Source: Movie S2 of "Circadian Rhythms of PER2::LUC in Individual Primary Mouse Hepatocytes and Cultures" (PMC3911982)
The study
The authors isolate primary hepatocytes from mice carrying a PER2::LUC reporter, keep them in a collagen gel sandwich, and record their light output to ask how the clocks of liver cells behave in culture and whether cells share circadian information.

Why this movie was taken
It is the cellular imaging of a culture made only of wild-type Per2Luc hepatocytes, apparently the one mapped in the paper's Figure 4 (that analysis starts at an earlier day than this movie's label). PER2::LUC is a fusion of the clock protein PERIOD2 with luciferase; with luciferin in the medium, brighter grey means more PER2::LUC light. Medium was changed before recording began. Single panel, 4x objective, cooled CCD camera, 4x4 binning. Each frame is a one-hour exposure, taken continuously; the red label gives days in vitro (DIV), from DIV 5 to DIV 10. No scale bar; the methods give 13 µm per pixel, so the field is probably about 3.3 mm wide.

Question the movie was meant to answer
How does PER2::LUC light from individual hepatocytes change over days, and how do cells in different parts of the field compare?

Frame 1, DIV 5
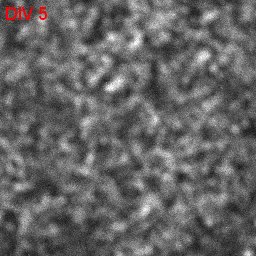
Primary mouse hepatocytes lie between two collagen layers, which help them keep their polarity and liver character, and each carries its own circadian clock. In that clock, CLOCK and BMAL1 switch on the Per and Cry genes; PER and CRY proteins build up, enter the nucleus and repress CLOCK–BMAL1, then are degraded, so that the cycle restarts about once a day. Because luciferase is fused to PER2 itself, light tracks the level of a working clock protein. Without the SCN, feeding rhythms or hormonal cycles, timing must come from the cells, their neighbours and the medium. The recent medium change probably gave the clocks a shared reset, as it does in other cultures. The experiment asks whether they then stay in step and whether position matters.

At DIV 5, PER2::LUC is present across the culture but unevenly. A few strong patches stand out among moderately glowing cells, and at the assumed scale the larger ones probably combine several hepatocytes. Dim gaps could be cells low in PER2 or places with few living cells. The differences may reflect phase, expression level or local cell density; one hour's exposure cannot separate these, or show whether PER2 is rising or falling.

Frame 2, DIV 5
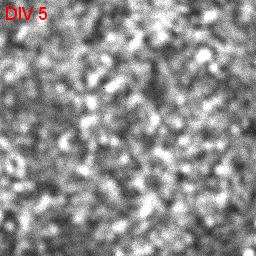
The hepatocytes are accumulating PER2 together: within one hour, PER2::LUC rises by about 40% across the whole field, so many of these clocks are on the rising part of their cycle at once. CLOCK–BMAL1 is probably driving Per2 hard, with new protein made faster than casein kinase-marked PER2 is degraded. Such a broad rise fits a shared reset by the medium change, but fresh medium could also raise light directly, by inducing Per2 or by supplying luciferin that is still entering the cells. In other luciferase recordings, light is transiently high after a medium change and the first cycle is usually left out of rhythm analysis (PMC3974647), so one rise does not yet show a rhythm.

The gain is close to proportional. Bright patches and dim gaps brighten by about the same fraction, with cell-sized areas mostly gaining between 30 and 60%, so patches that were already moderate, including a ring of signal near one edge, now stand out strongly. The brightest patches are clipped to white, so their gains cannot be ranked. The gaps look dark mainly by contrast; they may hold few reporting cells, cells with little PER2, or light scattered from neighbours.

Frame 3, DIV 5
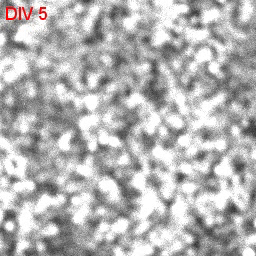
Most of the hepatocytes are still accumulating PER2, but a small minority have already turned down, so the clocks appear close in phase without being identical. PER2::LUC climbs strongly across the lower half and along both sides of the culture, while in the upper centre several previously bright patches fade. An elongated one drops to a moderate glow, and another sinks almost to the level of its surroundings. Those cells have probably passed their PER2 peak, with repression of Per2 and degradation now outpacing synthesis.

Patches just below them keep brightening, so a loss of luciferin or a culture-wide change cannot explain the fall. Cell death or damage still could, as could a local change in the luciferin, oxygen or ATP that luciferase needs; a return of light next cycle would favour an early phase. The clustering of these cells might reflect local signalling or shared conditions, and one passage cannot tell which.

The larger dark gaps are filling in: they gain about a third within the hour, at least as much in proportion as the tissue around them. They therefore probably hold reporting cells that started lower or later, rather than none.

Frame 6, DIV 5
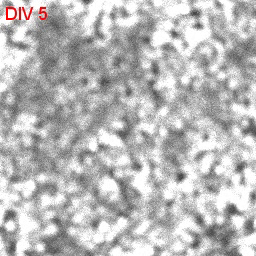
Most of the hepatocytes reach their first PER2 peak in these three hours and then turn down. PER2::LUC averaged over the culture climbs for about two hours more and then slips, with most of the field falling by the last hour, so PER–CRY repression of Per2 and PER2 degradation have probably caught up with synthesis.

The first downturn has a spatial order. It spreads through the upper left-centre, where the patches merge into a dim zone, then reaches strong patches nearer the middle and in the right-centre, then much of the lower culture, while cells along the top and right edges stay bright or gain. So many neighbouring cells fading in sequence makes scattered cell death less likely. The order could reflect coupling between cells, but independent clocks set to graded phases by local density or medium conditions would look the same.

The upper centre behaves oddly, however. Its light falls by about a fifth within an hour and then levels off, edging up in places, where a clock past its peak should keep losing PER2. Overlapping cells of different phase, or a local change in luciferin, oxygen or ATP, could give such a step.

A large gap in the upper centre-right has now brightened to near its surroundings, so it probably held later-phase cells; several small ones remain dark.

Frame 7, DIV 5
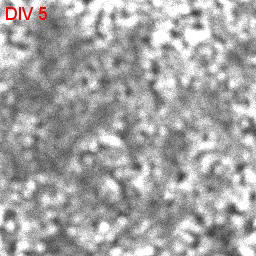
PER2 is now falling across most of the culture, so decline has become the common state. PER2::LUC drops most in the lower left, where broad patches that were saturated shrink to small separate spots and the cells between them sink to dim grey. In these cells, PER–CRY repression has probably cut Per2 transcription, so degradation clears PER2 faster than it is replaced. The upper-left edge, bright or gaining before, now fades too, which fits later-phase cells passing their peak.

The upper centre, which dimmed first, is the exception: it hardly changes in this hour, and a few places still edge up. Its early drop was therefore a step followed by a pause, which one synchronous early phase would not predict.

Several patches near the top and right edges stay white, but clipping could hide a fall there. Many surviving spots sit where the light was strongest before, so reporter level or cell density, as well as phase, probably sets their brightness. Several small gaps remain dark through both rise and fall, again suggesting few reporting cells.

Luciferin loss could add to so broad a drop; only a second rise would show a true cycle.

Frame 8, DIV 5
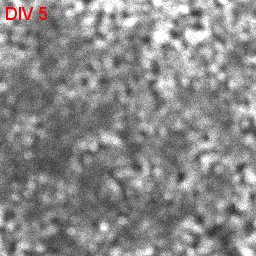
The hepatocytes are still clearing PER2, and no part of the culture has reached its trough. PER2::LUC drops again across the lower left and centre, where patches that were white are now grey spots in the same positions. The cells are therefore dimming in place rather than moving away, probably because PER2 degradation continues while PER–CRY repression keeps synthesis low.

The upper left-centre, which dimmed first, now resumes its decline but loses only about a tenth in this hour, against about a fifth elsewhere, and keeps faint cell-sized spots. It is now brighter than much of the lower left, so dimming first has not meant clearing PER2 first. Along the top and right, several patches remain bright, but their saturated areas shrink, so the later cells there appear to be falling too. This gives the decline a graded order without showing whether cells signal to one another.

A few isolated spots, including one in the lower left, stay bright while their neighbours fade, suggesting later phase or stronger reporter expression. Luciferin loss is still not excluded.

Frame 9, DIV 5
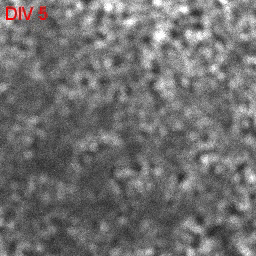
The hepatocytes continue to lose PER2, and the late cells along the top and right have now clearly joined the decline. PER2::LUC patches there, previously clipped to white, shrink to smaller bright cores or separate grey spots. Their PER–CRY repression has probably caught up with that of the earlier cells, leaving degradation ahead of synthesis, though they still hold the most reporter.

In the lower left, which loses about a quarter of its light in this hour, spots dim in place and the areas between them darken. The isolated bright spot there also drops from white to modest grey while staying slightly above its neighbours, so its cell or small cluster was probably somewhat late, or makes more reporter, rather than being stuck high.

The upper left-centre keeps falling too, but more slowly than the rest, and the lower left is now clearly darker than it. Neither a PER2 trough nor uniform background light therefore sets its level; cells that were first to dim still carry PER2 to lose, so they may be a mixture of phases. No second rise is visible, so luciferin loss could still contribute.

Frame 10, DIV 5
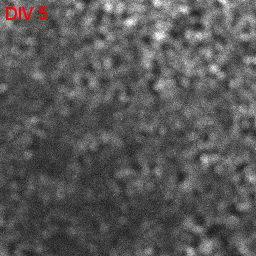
The hepatocytes are losing PER2 everywhere, and the lower part of the culture is furthest through the decline. PER2::LUC falls by about a fifth in the upper right, in the broad glow and the bright cores alike, and by about a quarter in the lower left, probably because PER–CRY repression now holds Per2 synthesis below degradation in nearly all cells. The lower left and lower centre sink to a dark field with faint cell-sized spots, roughly an hour or two ahead of the upper culture.

The decline is not equal everywhere. A few compact spots in the upper half, including one in the upper right and one near the top, hold more of their light while their neighbours dim. In the upper left-centre, several small spots also stand out as the glow around them weakens. These cells may be later in phase or make more reporter; no rise shows any of them turning back up. Such differences argue against luciferin loss as the only cause, but do not exclude a contribution.

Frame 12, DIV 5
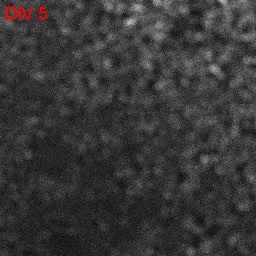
The hepatocytes are moving deeper into the low-PER2 phase, with the loss common to early and late cells. PER2::LUC falls by more than a third across the culture in these two hours: broad glowing patches in the upper right become grey, and the lower left becomes nearly featureless. PER–CRY repression probably still holds Per2 synthesis below degradation in most cells.

The upper left-centre dims with the rest and stays brighter than the lower left, although it was the first place to dim. A fall shared by cells of different apparent phase leaves room for luciferin loss or a falling background.

Against this decline, a few compact sources keep more of their light: one near the top, an elongated one in the upper right and smaller ones in the upper left-centre. A spot beside the bright one near the top becomes more prominent while its surroundings fade. Its cell or cluster could be starting to rebuild PER2, or be out of phase with its neighbours, but one spot is not a second cycle.

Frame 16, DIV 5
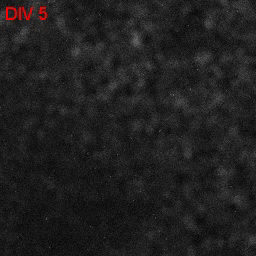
Most hepatocytes are now at or near their lowest PER2, while a few in the upper left and upper centre have stopped losing it. PER2::LUC falls furthest across the right side, where the late cells lose most of their remaining glow, probably because PER–CRY repression still keeps synthesis below degradation. The lower left is almost featureless, so further clearance there may be below detection.

Against this fall, several small patches near the upper left edge and one in the upper left-centre hold nearly level, and a stronger one near the top centre gains slightly, by about a tenth, while the tissue around them loses up to half its light. They therefore stand out where there was little distinct signal. In these cells Per2 synthesis probably balances degradation again, through an early restart, a late or irregular clock, or overlapping cells of different phase. Uniform luciferin loss would not hold them level, but only the top-centre source shows any real gain.

The bright sources near the top and the elongated one in the upper right have faded, so they were probably late or strong reporters.

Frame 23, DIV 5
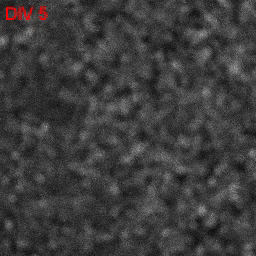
The hepatocytes have passed their trough and are rebuilding PER2 across the culture, the second rise needed to show that the clocks keep cycling. PER2::LUC sinks a little further, lingers near its minimum, then climbs slowly and later faster, doubling within about five hours. PER–CRY has probably been degraded far enough to free CLOCK–BMAL1, so new PER2 now outpaces its loss. With the medium change before recording, this looks self-generated, and luciferin loss cannot explain the earlier fall alone.

The nearly featureless lower left and centre regain many separate, cell-sized spots, so those cells were alive at low PER2. The centre and right brighten slightly ahead of the left, although the right had cleared its PER2 late, so the order of the fall does not carry over into this rise. Several small gaps and a left-centre zone remain dim, from few reporting cells or later phase.

The upper-left patch that stood out near the trough stays level and then brightens with the field, losing its lead, so it had probably not restarted early. The top-centre source fades into its surroundings before they rise, so it was probably a late or strong reporter.

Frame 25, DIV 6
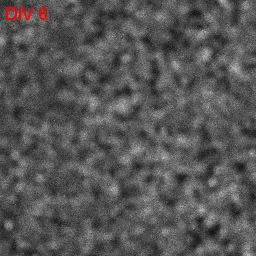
The hepatocytes are still rebuilding PER2 together, and the second rise now runs through most of the culture about a day after the first, as expected of a circadian cycle. PER2::LUC climbs by about two fifths over these roughly two hours, strongly in the lower right and centre, so CLOCK–BMAL1 is probably driving Per2 faster than PER2 is degraded. Many small gaps stay dark beside brightening cells, which argues against a simple rise in background and again suggests few reporting cells there.

Much of the gain comes from the dimmer areas between the spots that led the rise. The dim left-centre zone gains by more than half and fills with moderate light, so it probably holds living cells that restarted later. By contrast, the upper-left patch gains only about a third and stands out less, while of a pair of spots in the left-centre one gains less than average and the other more. The upper-left cells may be slowing toward their peak, or their neighbours may simply be catching up; so short an interval cannot separate these.

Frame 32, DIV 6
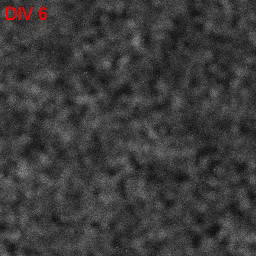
The hepatocytes complete their second PER2 rise and turn down together, so most of these clocks have now peaked twice, about 23 hours apart. PER2::LUC climbs for another two to three hours, levels off, then falls increasingly fast across the field, probably as PER–CRY repression again cuts Per2 synthesis below degradation.

The turn is not simultaneous. Cells in the upper right and right dim first, while the left-centre zone that restarted late keeps its light longer, and one cluster there brightens after the right has begun to fade. In the first decline the lower left had cleared its PER2 first and the top and right last, so that order is not a fixed spatial sequence.

The second peak is much weaker, with none of the earlier saturated patches. Luciferin loss, weaker individual rhythms or a transient extra response to fresh medium in the first cycle could explain that; phase spread alone would not dim individual patches. Several small gaps stay dark through this peak too, supporting few reporting cells there.

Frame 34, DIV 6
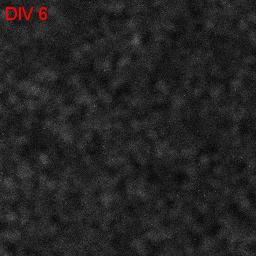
The hepatocytes are clearing PER2 quickly on the falling side of their second cycle. Over about two hours, PER2::LUC drops by roughly 40% across the whole field, and the broad glow through the centre and lower right breaks into faint, separate spots. A fall this fast needs existing PER2 to be removed, since stopping synthesis alone would leave old protein glowing. Kinase-marked PER2 is therefore probably going to the proteasome while PER–CRY holds Per2 transcription down.

The left side keeps slightly more of its light, including several patches in the left-centre zone that restarted late, which supports a later phase there. A few compact spots toward the left edge fade more slowly than the rest, losing about a third; another in the upper centre also persists. These cells may be late or strong reporters.

The dark gaps now contrast less because the cells around them have dimmed, so this says nothing new about what the gaps contain.

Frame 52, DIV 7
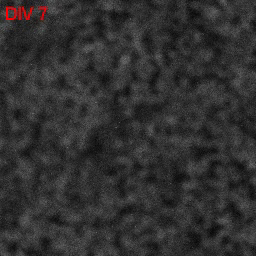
The hepatocytes finish clearing PER2, pass through a deep shared trough and climb to a third peak, about a day after the second. PER2::LUC falls until the field is almost black, so few cells can be far out of phase. It then returns slowly and later faster across the culture, slows, and has just begun to slip by the end, probably as PER–CRY is first degraded, freeing CLOCK–BMAL1 to restart Per2, and then builds up again. No new medium change is reported.

Cells in the centre and right show the first clear spots, while the left-centre stays nearly dark and catches up later. It still holds or gains light when the upper right is already dimming. Its lateness in both cycles suggests a phase difference that persists, though coupling and local conditions remain possible causes. One small source beside it never dims as far and glows before its neighbours, so its cell or cluster probably restarted early or overlaps with another of different phase.

The persistent spots toward the left edge finally fade, fitting late or strong reporters. Several small gaps still stay dark, again suggesting few reporting cells.

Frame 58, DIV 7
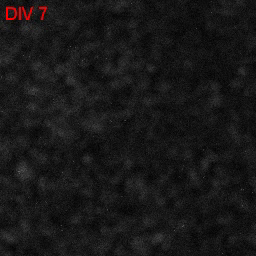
The hepatocytes move down from their third PER2 peak together, again about a day after the previous turn. PER2::LUC eases at first, then falls to about half over these roughly six hours until only faint patches remain. PER–CRY has probably shut down Per2 transcription again while degradation removes existing PER2.

The upper right darkens first, close to two hours ahead of the left, while the left and left-centre hold their light at first and keep a broad faint glow to the end. The same right-before-left order appeared in the second decline with a smaller gap, so the phase difference has lasted over two cycles and may be widening. Coupling between neighbours could not be the only influence if so; lasting local conditions or slightly different periods could contribute.

A compact patch toward the left edge holds or slightly gains light while its neighbours fade, and becomes the brightest source before it too dims. It lies near the lagging spots of the last cycle and may be the same late cell or cluster.

This peak is weaker than the second; luciferin loss, damping within cells or spreading phases among overlapping cells could each contribute.

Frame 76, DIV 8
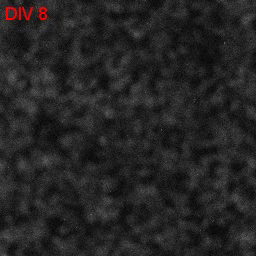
The hepatocytes clear the rest of their PER2, pass a third trough and rebuild it to a fourth peak, again roughly a day after the last. PER2::LUC sinks almost to black, lingers there for several hours, then climbs across the field before levelling off and beginning to fall. The CLOCK–BMAL1 and PER–CRY loop is probably still turning in most cells, with no new medium change reported.

The right and lower centre brighten while the upper left is still nearly dark. At the end the right and centre are dimming, while patches in the upper left hold or gain light. The lag of the left side thus extends to a third cycle, but coupling and local conditions remain alternative causes. It is not uniform: an elongated patch in the left-centre peaks and fades before its neighbours above, so phase also differs locally.

Part of the left-centre that glowed late in the last cycle is now dark, through delay, cell movement or loss. Few strong patches stand out at this faint peak, consistent with continued damping or luciferin loss.

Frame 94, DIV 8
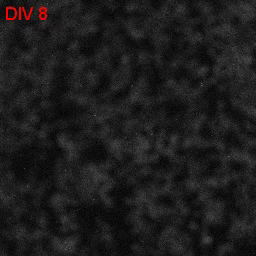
The hepatocytes clear PER2 from their fourth peak, pass another deep trough and complete most of a fifth rise, still with no new medium change reported. Over about three quarters of a day, PER2::LUC falls to near black, returns slowly, climbs faster across the field and is slowing again by the end. PER–CRY is probably being degraded, freeing CLOCK–BMAL1 to restart Per2.

The upper right again darkens first while left-side patches linger, and the right and centre lead the recovery. Lower-left-centre patches and a left zone that were bright at the previous peak are still dark, although most of the field has nearly finished rising. Either their cells are delayed by more than the usual left-side lag or many have been lost, and this frame cannot say which.

Phase also varies locally. An elongated left-centre patch brightens before its dark neighbours, much as one there led before, whereas a compact source on the right fades later than the cells around it. A faint spot in the dark left zone glows near the trough, then fades as others rise, suggesting an out-of-step or irregular clock. Such local exceptions show that any coupling between neighbours is not strong enough to align every cell.

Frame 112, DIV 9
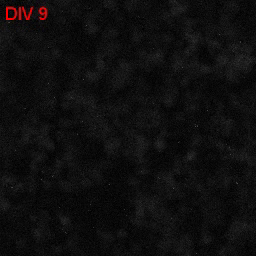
The hepatocytes reach a fifth PER2 peak, clear it into another deep trough and begin a sixth rise, still about once a day with no new medium change reported. PER2::LUC stays near its peak for a few hours, falls over roughly ten more until the field is almost black, then faintly returns. PER–CRY repression and PER2 degradation are probably giving way again to CLOCK–BMAL1 drive.

The upper right darkens two hours or so before the upper left-centre, which still glows, then leads the recovery along with scattered central spots. The phase difference has therefore lasted into another cycle, which either coupling or local conditions could maintain.

The dark left zone and the dark lower-left-centre, both bright at the fourth peak, hardly brighten at all in this one, so a modest lag does not explain them. Faint patches now appear in and beside the left zone, near the trough, so some cells there may be far out of phase; in the lower-left-centre, where the light collapsed between one peak and the next, cell or reporter loss is more plausible.

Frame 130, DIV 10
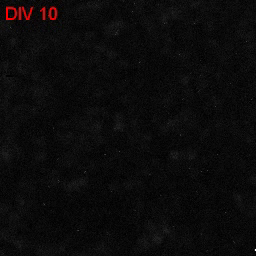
The hepatocytes complete their sixth PER2 rise and clear it again, still about once a day with no new medium change reported. Over roughly 18 hours, PER2::LUC climbs, holds a low peak late on DIV 9, then falls through DIV 10 until the field is almost black. CLOCK–BMAL1 drive has probably given way once more to PER–CRY repression and PER2 degradation. The faint peak fits further damping or luciferin loss.

The right and centre lead the rise and the upper right dims first, while patches in the upper left and along the left edge are still gaining or bright. The right-before-left order therefore lasts to this decline, though coupling and local conditions remain alternative causes. The core of the lower-left-centre stays dark through another peak, strengthening cell or reporter loss there, while a strip of cells along its upper margin brightens late and still glows faintly at the end.

In the right-centre, a compact source emerges as its neighbours fade and remains visible near their trough. Its cell or cluster is probably well out of phase, so daily rhythms persist without every neighbour being aligned.

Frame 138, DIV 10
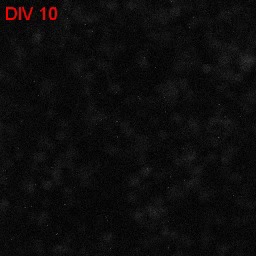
The hepatocytes pass their sixth full trough and begin a seventh PER2 rise, again about a day after the last and with no new medium change reported. PER2::LUC stays near black for several hours, then returns faintly as many cell-sized spots, so PER–CRY has probably been cleared enough to free CLOCK–BMAL1 again. The upper right and right turn up first and gain most, while the left follows a few hours later, so the right-before-left order persists.

Some cells remain out of step. In the right-centre, a compact source brightens early and then fades as the patch beside it gains, and of a neighbouring pair below, one dims while the other strengthens.

The elongated patch at the upper margin of the dark lower-left-centre holds its light into the trough and fades as others rise. It probably belongs to late or longer-period cells that survived beside the lost area, whose core still shows no clear rise. The light is now close to noise, so finer timing is uncertain.

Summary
Each hepatocyte carries its own clock: CLOCK–BMAL1 drives Per and Cry, PER–CRY represses that drive, and degradation of the repressors restarts the cycle. PER2::LUC reports PER2 protein. During DIV 5, hepatocytes across most of the field accumulated PER2 to a strong peak, probably set in step by the medium change and perhaps boosted by it. The upper left-centre dimmed first but then paused; the lower left cleared its PER2 first and the top and right last. Late on DIV 5, PER2 rose again as many cell-sized spots, showing that dimmed cells were alive and cycling. Further peaks followed on DIV 6, on DIV 7, at the start of DIV 8, at the end of DIV 8 and late on DIV 9, averaging about 22.7 hours apart, with deep shared troughs between them and a seventh rise beginning late on DIV 10. No new medium change was reported, so these rhythms look self-generated. Peaks weakened throughout. From the second decline onward, the right usually turned before the left, and local timing spread out. Two areas on the left and lower left-centre, bright at the fourth peak, hardly lit again, probably through cell or reporter loss.

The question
PER2::LUC from individual hepatocytes or small clusters rises and falls about daily for six cycles, with falling amplitude. Cells across the field stay broadly in phase, but after the first cycle the left lags the right, by under an hour in the second decline and typically one and a half to two hours from the third, and some neighbours differ by much more. The spread of local half-fall times grows from about half an hour in the second cycle to well over two hours in the sixth. The movie answers the question partly. The shared rhythm is clear from the DIV 5 rise, fall and renewed rise and the later troughs; the DIV 7 decline shows the left holding light after the upper right darkens. Clipping early, near-noise light by DIV 10 and overlapping cells limit single-cell phases and amplitudes. The movie cannot tell whether cells share timing information or independent clocks keep local phase differences.

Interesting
1. The phase order changes after the first cycle: the first decline runs from the lower left to the top and right, but the right leads later, and later cycles resemble one another rather than the first. Responses to the medium change may have faded, local periods may differ, or coupling may reorganise phase; dispersed fibroblasts, by comparison, show no effect of position (PMC3315561). I am sure of the change, not its cause. Fit periods by position, rotate or sparsely plate cultures, and block gap junctions.

2. Peaks weaken within patches while troughs stay deep and timing spreads out, so cells may keep cycling as reporter output falls and neighbours slowly drift apart. I am sure of the dimming and fairly sure of the spread, unsure whether clocks damp. Replenish luciferin without changing medium, include a constitutive luciferase control, and track single cells.

3. Compact sources, as in the right-centre on DIV 10, glow near their neighbours' trough, and on DIV 5 a patch of the upper centre lost a fifth of its light in an hour and then paused. The compact sources may have different periods, irregular clocks or weak coupling; the step could also come from local luciferin, oxygen or ATP. I am moderately sure the sources are out of step, but overlap is possible. Use nuclear labels and higher magnification to track them, add a constitutive luciferase, then mix cells with known different periods.

